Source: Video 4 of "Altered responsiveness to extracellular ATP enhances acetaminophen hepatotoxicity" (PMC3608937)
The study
The authors overdose mice, primary mouse hepatocytes and HepG2 cells (a human hepatocyte-like line) with acetaminophen (APAP), and test what part extracellular ATP, its P2 receptors and intracellular calcium play in the injury.

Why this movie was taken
It is the APAP-treated half of a pair; the other movie shows control HepG2 cells. Cells on glass coverslips were kept with APAP for 24 h (10 mM in the caption, 20 mM in the main text), loaded with the calcium dye Fluo-4-AM (4 µM; brighter when calcium rises, in cytosol and nucleus) and filmed by time-lapse confocal microscopy in Hepes-buffered solution. ATP (10 µM) was used as the stimulus; the moment of addition is not marked in the frames. Single panel in false colour, apparently a rainbow scale: black/blue low, green then red higher, grey-white highest. No clock or scale bar is printed; frame interval and scale are not given. The DivX logo is from the video software.

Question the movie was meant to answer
Does intracellular calcium change in APAP-treated cells given ATP, in which cells, and with what time course?

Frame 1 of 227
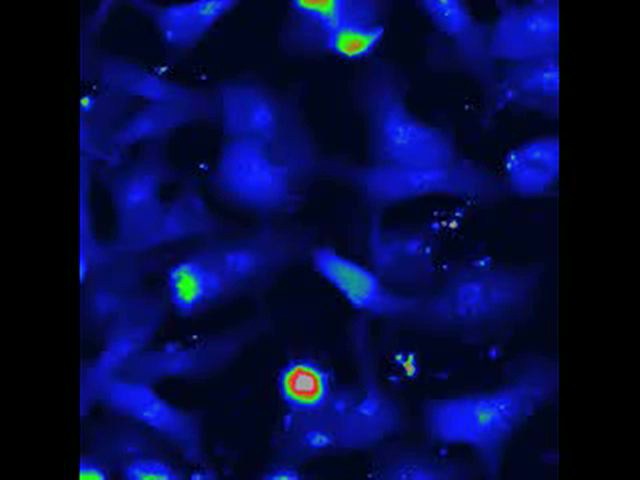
These are HepG2 cells, a hepatocyte-like human line, after 24 h with acetaminophen, and most are holding cytosolic calcium low. In healthy cells, pumps do this by moving calcium into the endoplasmic reticulum and out across the plasma membrane. ATP outside the cell, which injured neighbours can release, acts on P2 receptors. P2Y types typically work through Gq, phospholipase C and IP3 to open ER stores, while P2X channels admit calcium directly. Adding ATP therefore probes whether drug-exposed cells still have working receptors, stores and pumps.

The spread, elongated cells give dim Fluo-4 signal through their bodies, so most look unstimulated. Several, clearest at upper right and lower right, hold a brighter speckled patch off-centre, which is probably dye in organelles. Gaps separate many of the cells, which may reflect cell loss, though low plating density would look the same. A few cells stand apart: one compact, rounded cell is near the top of the scale, and several others are moderately high. The rounded one is probably injured and calcium-overloaded, but Fluo-4 is not ratiometric, so thickness or extra dye could also brighten it. Bright specks between cells are probably fragments of dead cells or trapped dye. One frame cannot separate a sustained elevation from a passing transient.

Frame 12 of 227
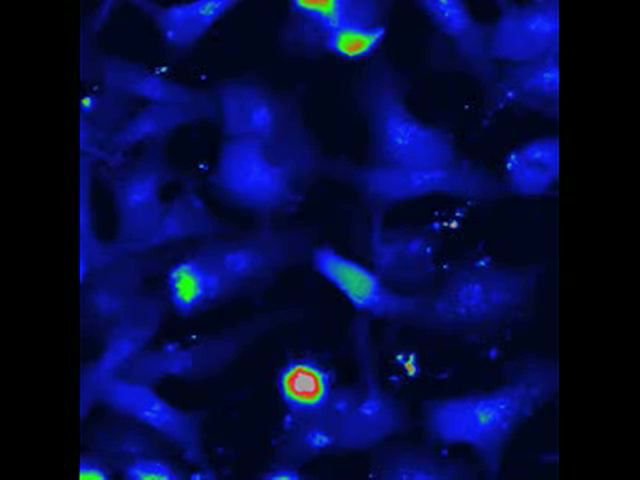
Most cells hold calcium steady over these frames: the spread cells stay dim, with none showing a spike, oscillation or wave passing to a neighbour. Calcium entry and leak are therefore roughly balanced by pumping, and ATP has probably not yet reached the cells, though the unmarked addition means a lack of response cannot be excluded.

The few bright cells are less settled. The rounded cell's top-of-scale core grows by about 30% in area, and the elongated cell in the middle and the pair at the upper edge brighten very slightly, while the dim cells fade a little, probably through bleaching. Nothing in these cells looks like a brief spike coming down, which favours a lasting state in which calcium leaks in slightly faster than a damaged cell can clear it. More dye or thickness could explain a high level, but less easily one that is rising. Because the frame interval is unknown, a slow transient remains possible. The spread cells' level here can serve as a provisional baseline for judging any later rise.

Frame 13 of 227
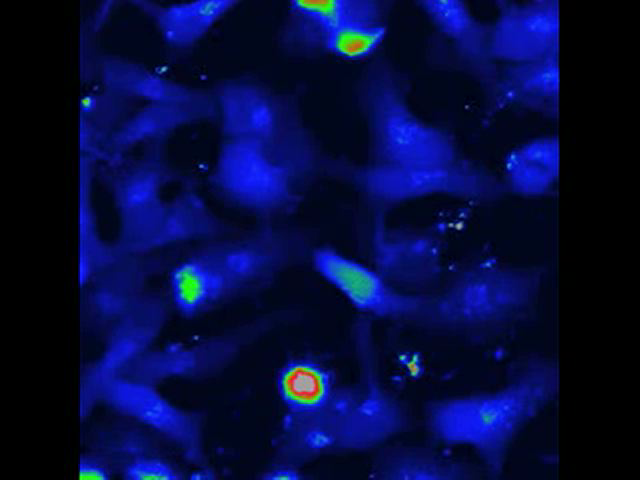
The cells' calcium does not visibly change over this single-frame step. The spread cells remain dim, and the rounded cell and the other bright cells keep their levels, so pumping still balances entry and leak, and no P2-receptor response is evident yet.

Several cells and the debris between them shift slightly in the same direction with their shapes intact, too uniformly for cell migration, so this is probably a movement of the field that the video compression shows unevenly. Adding ATP solution could have nudged the coverslip, but so could stage drift, so the shift is not proof of stimulation. If it does mark the addition, a receptor-driven rise should follow once ATP reaches the cells, and continued quiet would point toward weak receptor signalling or depleted stores.

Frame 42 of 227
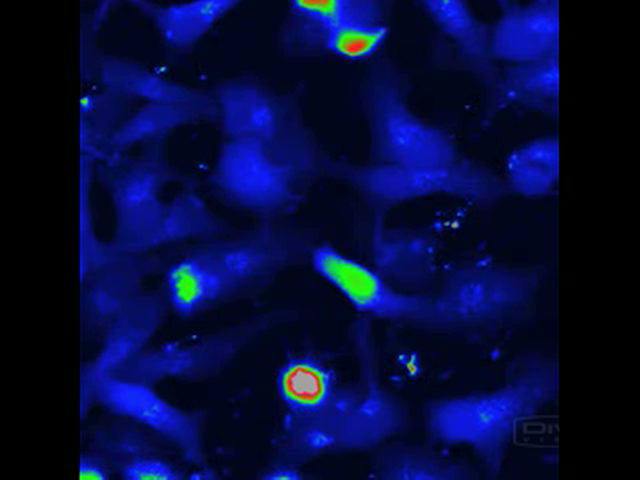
The compact bright cells are accumulating calcium, most clearly the elongated one in the middle, while the spread cells hold theirs low. The elongated cell's Fluo-4 signal climbs gradually through most of the interval, along the whole cell body, then levels off over the last frames. The rounded cell's top-of-scale core enlarges by nearly half, and the core of one cell of the pair at the upper edge also brightens steadily. The dim spread cells do not rise, including those touching the elongated cell, so no wave is passing between neighbours.

Rises confined to already elevated cells, without a sharp spike, fit slow calcium entry or leak outpacing weakened pumps, probably in cells injured by the drug. The dim cells and the bright specks between cells fade slightly over the same frames, so stronger illumination is not the reason. A P2-receptor response confined to sensitive cells is also possible, but ATP reaching the whole field would be expected to engage more cells if their receptors and stores work. The levelling in the elongated cell may mean that clearance has caught up with entry.

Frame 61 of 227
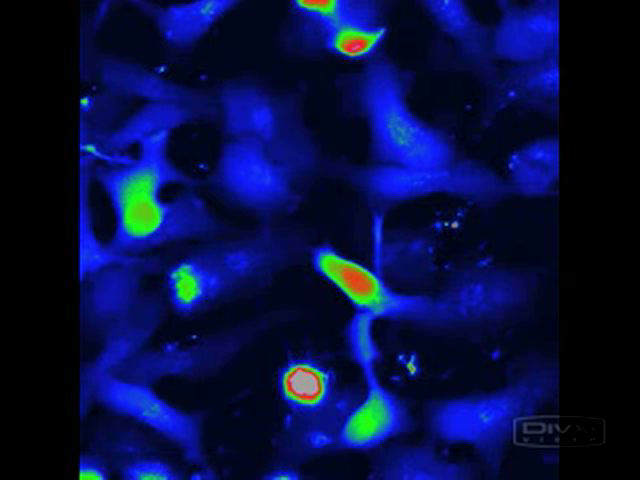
Several previously dim cells now release or admit calcium abruptly, probably because ATP has reached them and engaged their P2 receptors. Until about frame 57 only the compact bright cells change: the elongated middle cell climbs again, and the rounded cell and the upper-edge pair keep gaining slowly. Then a thin process beside the elongated cell brightens (frames 57–58), and by frame 59 so do the cell near the left edge and the process reaching up from the cell below. That lower cell's own body lights up only at frame 61, two frames after its process. The spread cell in the upper right rises modestly.

Near-simultaneous rises in widely separated cells favour a shared stimulus in the bath over a wave between neighbours. Within the lower cell, calcium rises in the process before the body; a thin process has much membrane for little volume, so it may simply fill first, but a signal passed from the elongated cell it reaches is also possible. The speed fits IP3-driven store release or P2X entry; the dye cannot separate them. Many cells remain dim, perhaps from uneven receptor expression, drug damage or later ATP arrival. The elongated cell's earlier levelling was only a pause, and its slow climb began before this burst, suggesting a separate cause.

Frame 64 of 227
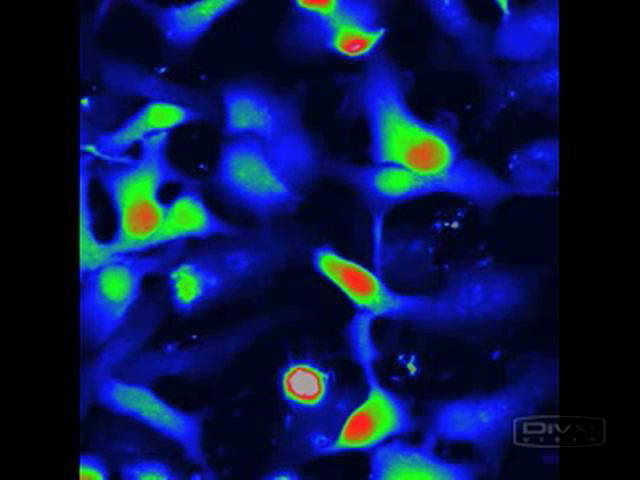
The cells are now mounting a field-wide calcium response, probably because ATP is engaging P2 receptors on most of them. The upper-right spread cell jumps within one frame, while the first responders near the left edge and below the elongated cell climb further. One frame later, their neighbours, the cell at the lower edge and several at upper left follow. Much of the earlier dimness was therefore delay, not lost receptors. Staggered onsets fit cells crossing an IP3 threshold at different times, or uneven ATP arrival. Touching cells that fire one after another could also be relaying the signal, but distant cells join in the same frames.

The signal is strongest in rounded cores, probably nuclei, which cytosolic calcium enters through nuclear pores. The ragged compact cell at left stays flat although mid-scale, so it is probably dead or unresponsive; the rounded cell may be too near the top of the scale to show a rise. Some right-hand cells remain dim, and no responder is yet recovering.

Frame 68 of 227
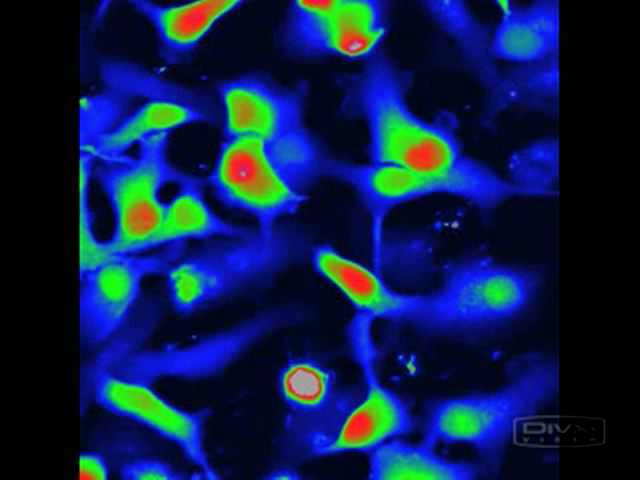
More cells now fire, so more of the earlier dimness was delay: functional P2 receptors and calcium sources probably persist in most of these drug-exposed cells. The two adjacent cells at upper left of centre, which had begun to brighten by frame 64, surge together, and the cell at the top edge and the elongated one at lower left rise with them and keep climbing. The apparent halt at frame 65 is a repeated picture, so recruitment is continuous and not a separate second wave. Dim cells on the right follow, mostly in the last two frames. Distant cells joining together still favours ATP in the bath, with each cell reaching its own IP3 threshold, although touching neighbours could be helping each other.

In the lower of the adjacent pair, the whole body brightens first, then a round core overtakes it, consistent with calcium spreading from cytosol into the nucleus. The first responders hold a plateau with no recovery, so release or entry is balancing clearance. The ragged and rounded cells show no step at this time.

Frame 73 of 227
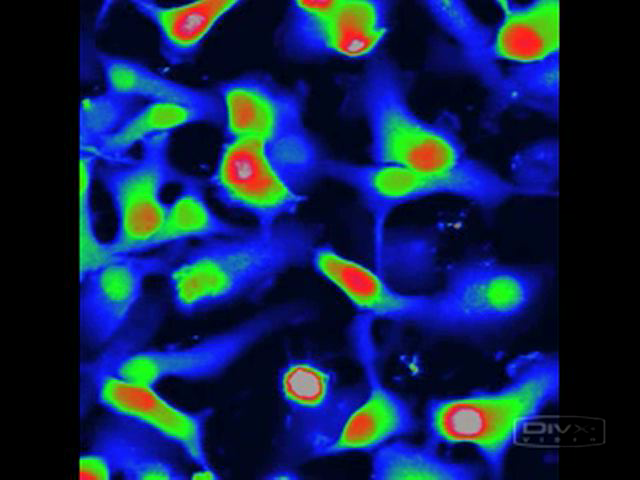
Late-responding cells are now releasing or admitting calcium, while the earliest responders are beginning to clear theirs. The upper-right corner cell rises, and the lower-right cell surges from mid-scale to the top within about three frames, its probable nucleus brightest and its body filling as well. An elongated cell at upper left and the one touching the lower-left responder join more weakly. A long delay therefore does not mean a weak response: slow ATP arrival or a high IP3 threshold could delay a cell whose stores or entry routes remain strong.

The first responders near the left edge, below the middle cell and at upper right dim slightly, as does the lower-edge cell, suggesting that pumps are starting to outpace release and entry; dye bleaching could contribute. The spread cell touching the ragged body now responds: a rounded area next to that body, probably the spread cell's nucleus, fills between frames 69 and 73 along with its cytoplasm. The ragged body keeps its own outline and gains little, so the new signal beside it does not show that it responds to ATP. Some cells still stay dim.

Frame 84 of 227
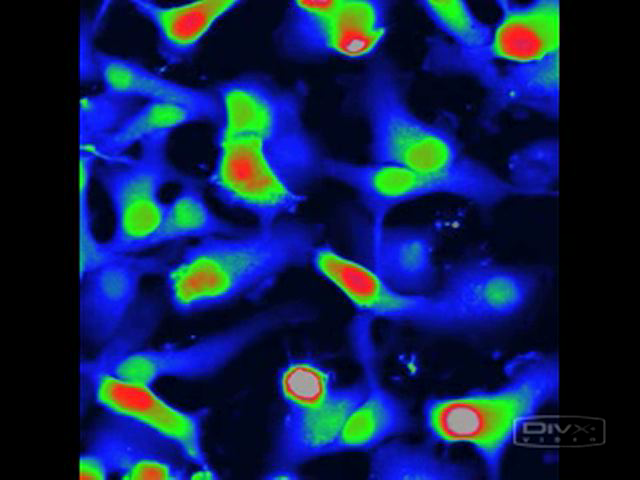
Most responders are now clearing calcium while a few more begin to respond, so the field is shifting from release or entry to recovery. The left-edge cells, the upper-right pair's larger cell, the cell below the middle one and the right-hand cell with the round nucleus decline steadily, though all remain well above their starting level. These declines are much slower than the rises, as expected when pumps gradually outpace a fading source. Bleaching cannot be the main cause, because other cells hold or gain signal at the same time.

The flat cell touching the rounded one starts to rise around frame 76 and fills broadly as its other neighbour dims. A cell at the lower-left edge, bright from the start, climbs by frame 84 to the upper part of the scale, and a small one beside the middle cell brightens weakly. Contact could relay the signal, but scattered late onsets also fit differing thresholds.

The elongated middle cell and the lower-right cell stay high, and the spread cell beside the ragged body and the lower-left responder climb slightly. Clearance therefore differs between cells, perhaps through drug damage to pumps or prolonged entry.

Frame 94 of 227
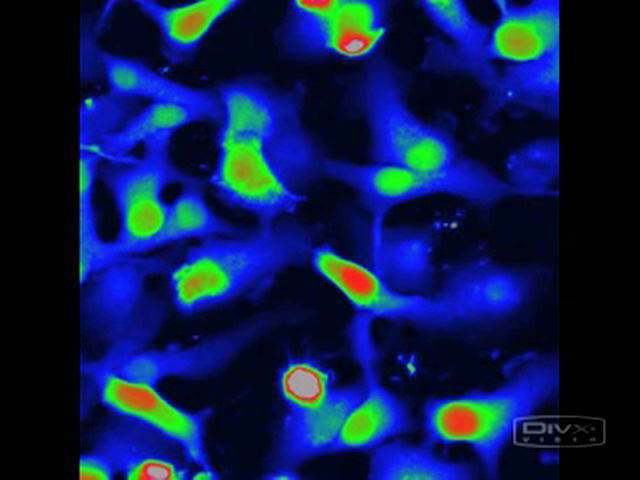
Clearance now dominates across most of the field, as pumps probably return calcium to the ER and out of the cell faster than ATP-driven release or entry supplies it. The lower-right cell drops from the top of the scale, so its persistence at frame 84 reflected a late onset more than failed pumping. The spread cell beside the ragged body and the lower-left responder, which had been climbing, also decline, and the upper of the adjacent pair recovers further than its partner. The elongated middle cell, though still high, has begun a slow fall.

Against this trend, the cell at the lower-left edge completes its late first rise, reaching the top of the scale by about frame 88 and staying there, so a cell that was already elevated before the burst can still mobilise more calcium. The early responder at the lower edge, which had faded, brightens again, and the left-edge cell and the one below the middle cell dip and then rebound slightly. Renewed IP3-driven release or calcium entry could explain these second rises, so receptors in those cells are probably not fully desensitised nor their stores exhausted. The rounded cell's core keeps enlarging slowly, consistent with failing calcium control.

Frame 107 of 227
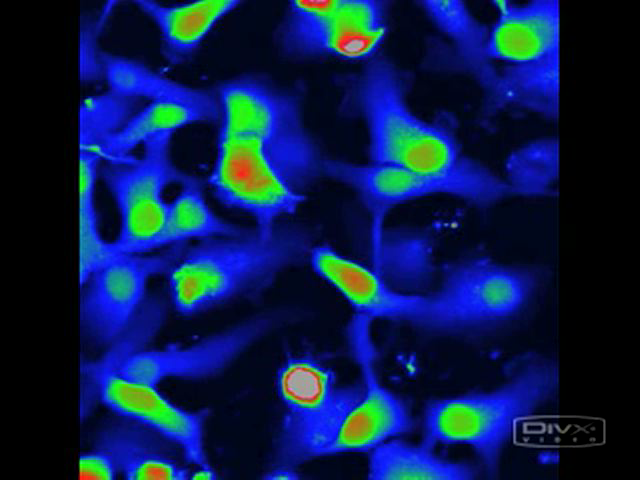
The cells' recovery is breaking into separate second rises, so much of the field now looks like slow, out-of-step calcium oscillation. The cell below the middle one, a first responder, climbs again and levels off around frame 101. Both adjacent cells at upper left of centre then rise, as does the larger cell of the upper-right pair, while its touching partner declines. The probable nucleus of the dim right-hand cell brightens again, and a dim left-side cell joins from about frame 103.

Opposite changes in touching cells favour each cell's own cycle of IP3-driven release and pump-driven refilling over tight coupling, though renewed entry could contribute. Repeated rises suggest that receptors and pumps still work in many drug-exposed cells.

Meanwhile the lower-right, lower-left and lower-left-edge cells keep clearing, and the flat cell beside the rounded one fades most of the way back. The elongated middle cell keeps falling, so its clearance is slow but not lost. The rounded cell and the upper-edge pair do the opposite: their top-of-scale areas go on growing without any cycle, which sets these probably injured cells apart from the responders.

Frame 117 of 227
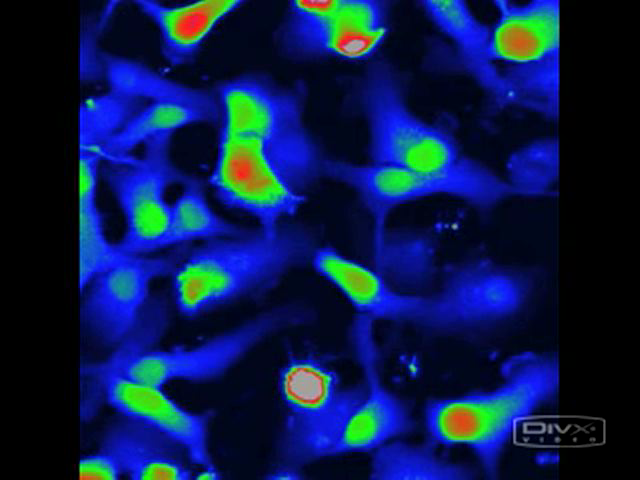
Calcium cycling continues out of step, with cells that were clearing now mobilising calcium again. The lower-right cell reverses its long decline: its spread body and process fill from about frame 112, and its probable nucleus then climbs steeply by 117, consistent with cytosolic calcium entering the nucleus. The top-edge cell left of centre and the upper-right corner cell, both earlier responders, also rise again over these frames, while the small cell touching the lower-left responder brightens weakly. Such repeats fit refilled ER stores and renewed IP3-driven release, although calcium entry could produce them too. These separated cells rise at similar times, so a shared influence such as residual ATP, or coincidence, remains possible.

Meanwhile the cell below the middle one loses its second rise, and the right-hand cell's nucleus fades again, so both still clear calcium effectively. The elongated middle cell and the larger upper-right cell also decline, whereas the adjacent pair holds its plateau. The rounded cell's saturated core still enlarges slowly and does not cycle, consistent with lost calcium control.

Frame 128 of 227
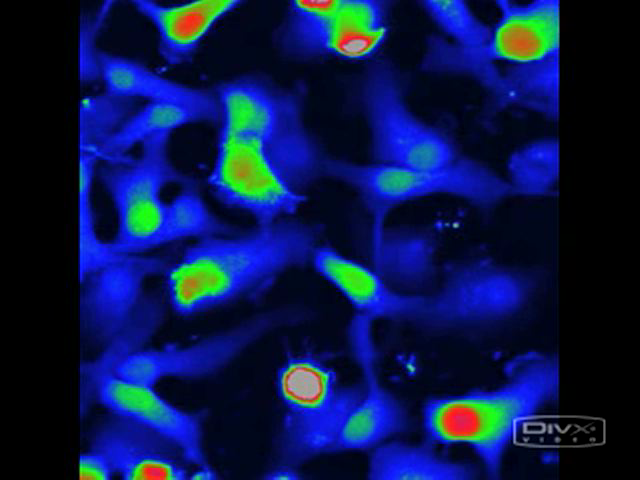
Clearance has regained the upper hand in most cells, as pumps outpace release or entry. The larger upper-right cell loses most of its second rise by about frame 123 and its touching partner fades more slowly. The cell below the middle one, the lower-left responder and its small neighbour, and several left-side cells decline too. This near-shared decline may mean that the stimulus is weakening, through ATP breakdown or receptor desensitisation, or that stores are running low; bleaching alone would not spare other cells.

Other cells run against the trend. The lower-right cell fills its probable nucleus to a plateau by about frame 120, while one lower-edge cell climbs steeply and an upper-left cell's core brightens weakly from about frame 121. The spread cell beside the ragged body also mounts a second rise, its probable nucleus filling again next to the ragged outline. One left-side cell stays high as its adjacent partner dims, again favouring cell-specific control over tight coupling. The ragged body itself and the rounded cell show no recovery.

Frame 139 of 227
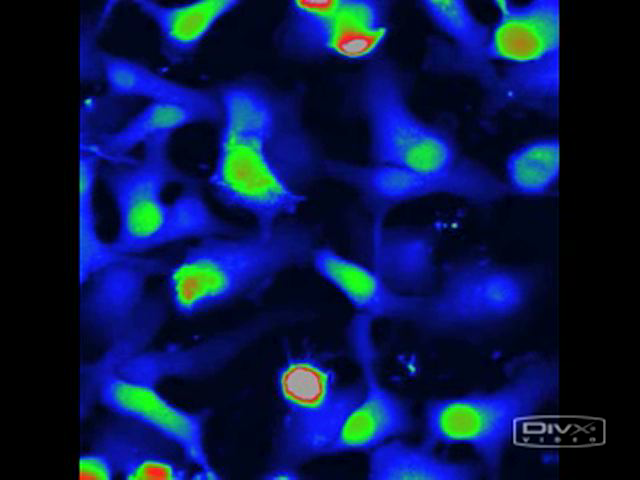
Individual cells are beginning a third calcium cycle while others clear their second, which weakens the earlier suggestion that the stimulus or stores were running out. The cell below the middle one climbs from about frame 132, roughly 30 to 40 frames after its previous rise, and the larger upper-right cell recharges on a similar schedule. That spacing fits stores refilling between rounds of IP3-driven release, though intermittent calcium entry could look the same. The right-edge cell, quiet until about frame 135, rises within a few frames, and the lower-left responder fills along its body.

Meanwhile the lower-right cell steadily clears its probable nucleus and its body and process together, showing that its pumps still work and its plateau was temporary. The top-edge cell left of centre also declines. In both touching pairs the partners diverge: the upper-right partner fades as its neighbour rises, and the upper of the adjacent pair empties while the lower holds, again favouring cell-autonomous cycles. The rounded and ragged cells barely change.

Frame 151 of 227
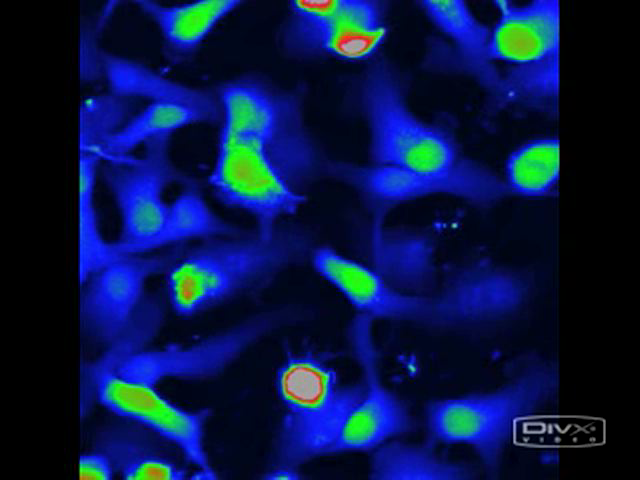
The cells keep cycling calcium out of step, with store release or entry outpacing pumps in some and clearance winning in others. The right-edge cell, in its first response, fills to a plateau by about frame 145, the lower-left responder keeps climbing, and the upper of the adjacent pair recharges slowly after emptying, its partner barely changing. Meanwhile the lower-right cell goes on clearing, a left-side cell's probable nucleus fades steadily, and the lower-edge cells decline. The mixed directions argue against bleaching or a field-wide loss of ATP as the main driver.

The spread cell beside the ragged body now empties its probable nucleus for a second time, while the ragged body keeps its outline and level. This supports two separate sources: a spread cell that cycles, and a ragged body that may be dead or unresponsive, with trapped dye or sustained high calcium. The rounded cell still shows no recovery.

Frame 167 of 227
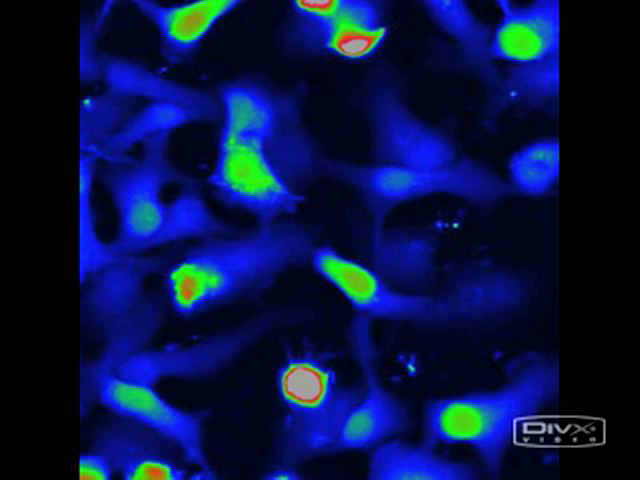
Calcium clearance now leads in many cells, while others start new rises, so the out-of-step cycling continues. The larger upper-right cell empties its probable nucleus by about frame 164, and the right-edge cell, the lower-left responder and the cell below the middle one also decline, showing that their latest rises were transient and their pumps still work. In the adjacent pair, the upper cell brightens briefly and then fades, while its partner stays high.

Against this trend, the lower-right cell climbs, steeply from about frame 162, its body filling too. Its rises near frames 73, 117 and now are roughly 45 frames apart, longer than the spacing in the cell below the middle one, which favours cell-specific cycles of IP3-driven release and refilling, though periodic entry remains possible. The elongated middle cell also reverses its long fall and gains slowly along its body, so it too can mount a second, sluggish rise. The top-edge cell left of centre rises, and a lower-edge cell fills.

The spread cell beside the ragged body brightens again while the ragged core barely changes, further supporting two separate sources. The rounded cell still shows no recovery.

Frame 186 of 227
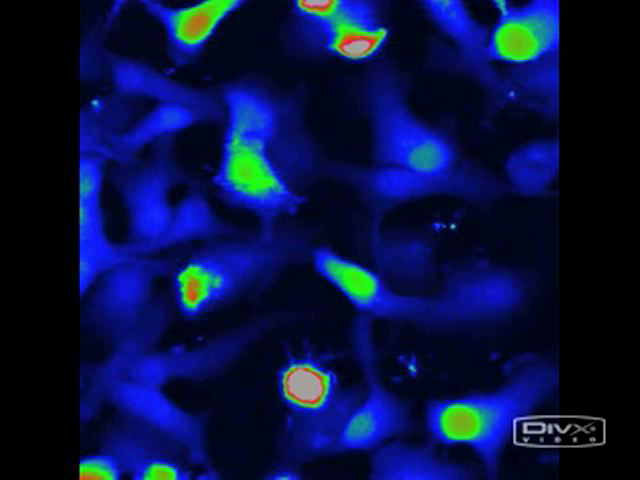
The cells continue their own calcium cycles, with pumps clearing most of them while a few refill their cytosol. The lower-right cell shows both phases: its probable nucleus climbs to a peak around frames 173 to 177, then falls partway by 183. This peak is shorter than the plateau after its previous rise, so clearance still works and now catches up sooner, perhaps because less calcium is released or enters.

The larger upper-right cell begins another rise around frame 177, roughly 40 frames after its last, while its touching partner fades. That again fits separate rounds of IP3-driven release and store refilling, though periodic entry remains possible. A dim cell on the right brightens weakly, and the upper-right corner cell gains slightly.

Meanwhile the lower-left responder, a left-side cell's probable nucleus and the right-edge cell approach their surroundings, and the upper of the adjacent pair fades as its partner stays high. The spread cell beside the ragged body dims while the ragged core persists. The rounded cell remains near the top, with no sign of recovery.

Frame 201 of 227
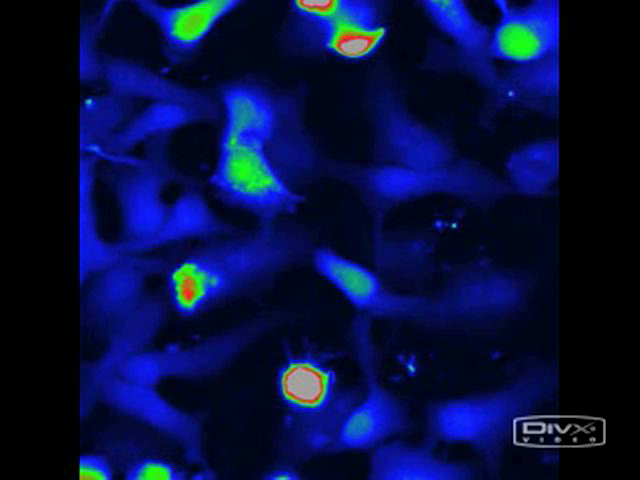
Clearance now dominates, with pumps lowering cytosolic calcium in most cells that were still elevated and no strong new rise starting. The lower-right cell loses its probable-nuclear signal in a steady fall, nearly matching its cell body by frame 199. The larger upper-right cell empties by about frame 196, so its latest rise was weak and brief. The elongated middle cell fades further, while the top-edge cell left of centre and the upper-right corner cell decline modestly.

This alignment could reflect ATP breakdown, receptor desensitisation or less-filled stores, but an earlier lull gave way to new cycles, so it may be only a shared pause. Bleaching may contribute, yet the ragged body keeps its signal and the upper of the adjacent pair brightens slightly as its partner dims.

A thin process near the left edge, one of the first structures to light up in the burst, brightens along its length and at a small swelling between frames 193 and 198. The field is still then, so this is probably a local calcium rise, although a slight focus change cannot be excluded. The rounded cell still shows no recovery.

